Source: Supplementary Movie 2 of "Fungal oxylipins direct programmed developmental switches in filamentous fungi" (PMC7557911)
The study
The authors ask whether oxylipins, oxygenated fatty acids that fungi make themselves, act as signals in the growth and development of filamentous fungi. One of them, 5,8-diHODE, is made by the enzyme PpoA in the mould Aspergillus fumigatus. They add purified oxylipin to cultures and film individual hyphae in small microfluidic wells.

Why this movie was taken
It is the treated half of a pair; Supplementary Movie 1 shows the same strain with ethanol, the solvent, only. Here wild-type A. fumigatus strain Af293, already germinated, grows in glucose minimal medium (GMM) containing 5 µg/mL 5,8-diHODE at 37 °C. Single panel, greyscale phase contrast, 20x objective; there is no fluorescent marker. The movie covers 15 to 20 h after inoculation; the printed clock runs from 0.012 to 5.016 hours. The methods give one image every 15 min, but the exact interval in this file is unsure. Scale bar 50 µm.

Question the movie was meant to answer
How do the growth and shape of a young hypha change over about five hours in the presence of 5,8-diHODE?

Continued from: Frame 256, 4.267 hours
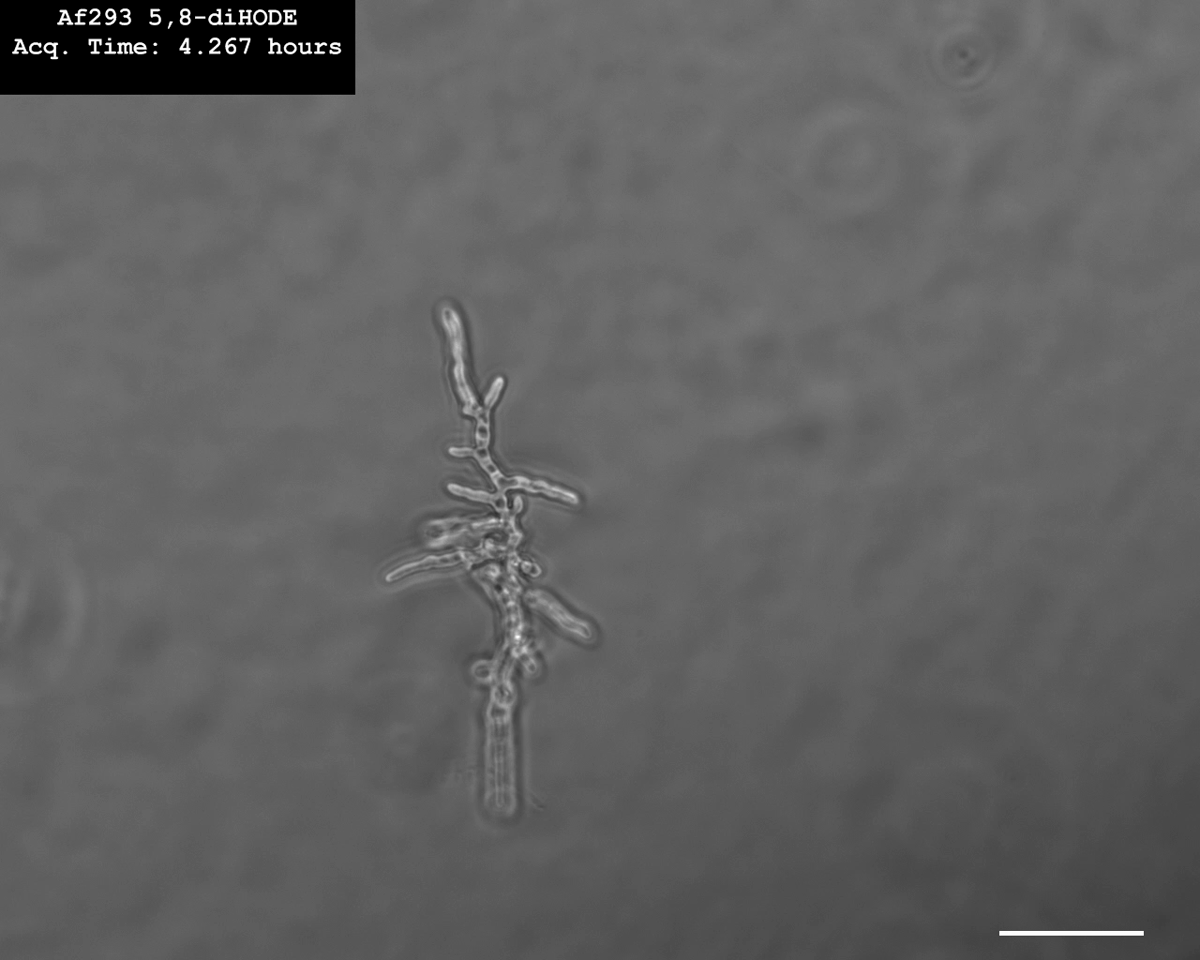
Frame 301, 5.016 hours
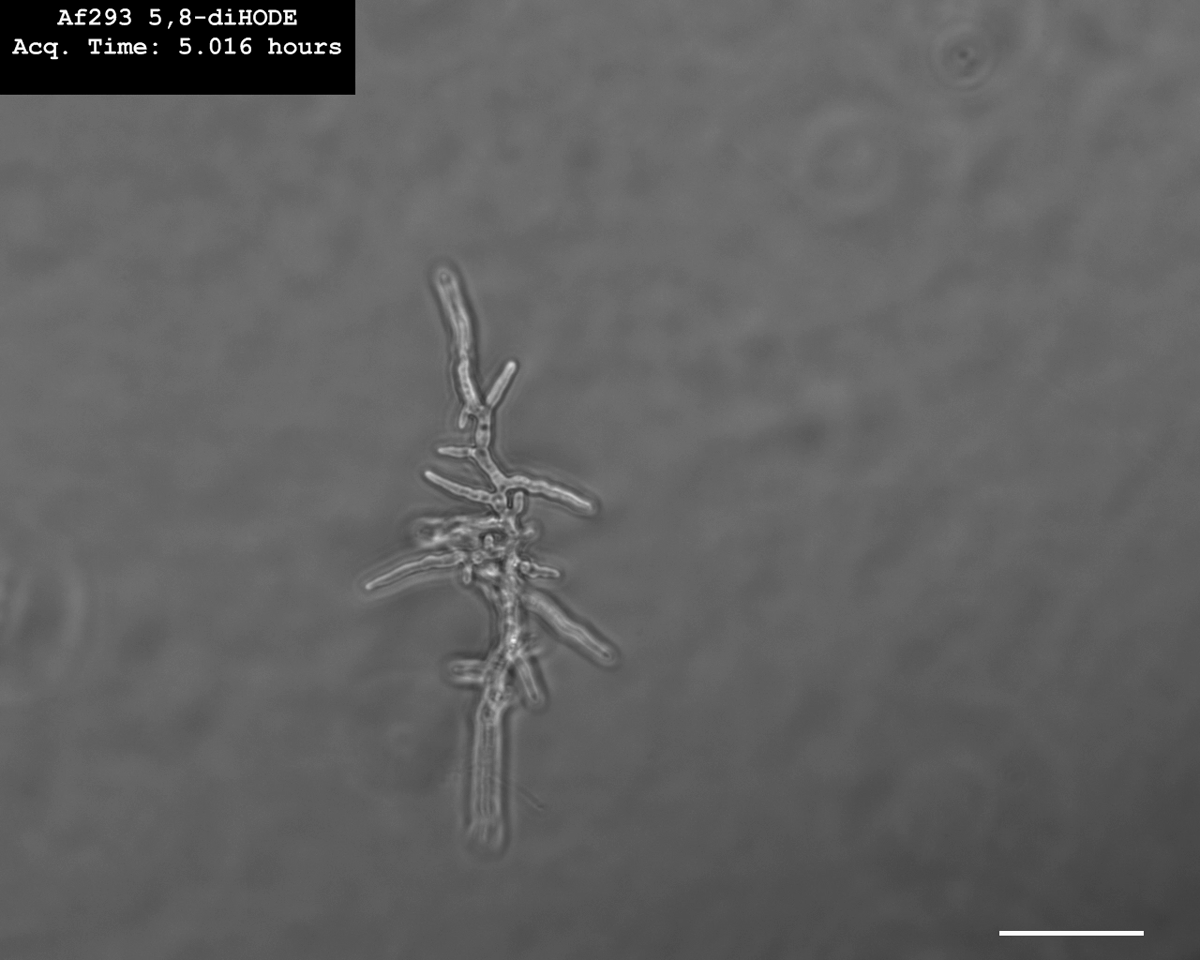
The hypha is now running a sustained, densely branched programme, with roughly eighteen likely apices, and it still starts new sites without stopping its main tips. The shorter arm's tip adds about 12 µm (16–17 µm/h), so the apical slowing I suspected earlier was temporary or due to tilt. The longer arm's blurred tip also advances, bringing the hypha from about 75 to roughly 200 µm end to end.

The kink branch reaches about 19 µm, and a stub opposite it, clear by 4.767 hours, completes another opposed pair. The longer arm's newest pair lengthens too; its ring becomes a sideways tube, supporting branching over swelling. Two or three small stubs on the longest older branch are probably second-order branches.

The ethanol-treated partner ends with about eleven apices on a main axis of nearly 300 µm, its two tips together adding about 85 µm/h against roughly 34 here. Total hyphal length is nevertheless similar, about 540 µm here and 570 µm in ethanol, although this hypha started longer. Growth has thus been divided among more, slower tips: about 30 µm of hypha per apex against 50. That fits 5,8-diHODE promoting lateral branching, with polarity sites probably competing for vesicles, but it compares one hypha with one.

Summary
*Aspergillus fumigatus* hyphae elongate where vesicles deliver membrane and wall-building enzymes to a turgor-stretched tip. A branch forms when a polarity site assembles in stiff side wall; these molecular steps are known from other work, not resolved here. This hypha began about 75 µm long with two tips and no clear branch (0.012 hours). By 0.766 hours two outgrowths had risen from its crooked middle region, and by 1.267 hours they were tubes. By 2.266 hours two further pairs had emerged roughly 40–46 µm behind the tips, giving about eight likely apices, and all four of these outgrowths had lengthened by 3.017 hours. Branching then spread outward, reaching about 30 µm behind the shorter arm's apex (3.266–3.767 hours). By 5.016 hours the hypha had roughly eighteen likely apices and spanned roughly 200 µm. Its main axis extended at about 25 µm/h overall, so branching did not stop the main tips, but neither did they show the sustained acceleration seen in the ethanol partner.

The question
Largely answered for this hypha. In 5,8-diHODE it changes from an unbranched tube into a densely branched young colony while both main tips keep growing. The frames at 0.012, 1.267, 3.017 and 5.016 hours show it best. The ethanol-treated Af293 hypha starts shorter (about 48 µm), branches from about 1.5–2 hours, and reaches nearly 300 µm along its main axis with about eleven apices; its two tips accelerate from about 27 to 85 µm/h combined. Early extension rates match, and first branches appear at lengths of about 80 µm here and 90–100 µm there, so the main contrast is later: more branches and slower main tips. I saw no bursting, lasting arrest or convincing swelling; the longer arm's late broadening is defocus, which makes its growth rate and the branch count uncertain. One hypha per condition cannot prove cause. In the CEA10 pair the treated main tips were not slower (about 93 against 73 µm/h combined in the first 1.25 hours), so slow tips may not be a general effect. Other work reports more lateral branching, septation and wall chitin in Af293 given 5,8-diHODE (PMC11069582), which supports the branching reading.

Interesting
First, several branch pairs arise at bends. The shorter arm's tip veered by 1.267 hours, and a branch emerged from that kink about two hours later, followed by a partner opposite. Steering may leave a cortical mark, or septa may lie there. Branches also arise at bends in the ethanol hypha, so this is probably not an oxylipin effect. The position is clear, the cause a guess; a chitin stain and labelled septin or formin would test it.

Second, length per apex stays near 25–32 µm from about 1.267 hours (roughly 130 µm over four apices) to the end (roughly 540 µm over eighteen), while in ethanol it ends near 50 µm (570 µm over eleven). Similar total length is thus split among more tips, as if 5,8-diHODE lowers the length needed per tip. I am moderately sure, given hidden branches and single hyphae; three-dimensional tracing of many hyphae across doses would test it.

Third, the longer arm's mature part swings sideways from about 3 hours. An arm of the ethanol hypha swings too when it has one short branch, so crowding cannot be the only cause; flow, contact with the well or asymmetric wall yielding could contribute. The movement is clear, the mechanism uncertain; beads to track flow and laser removal of neighbouring branches would separate these.

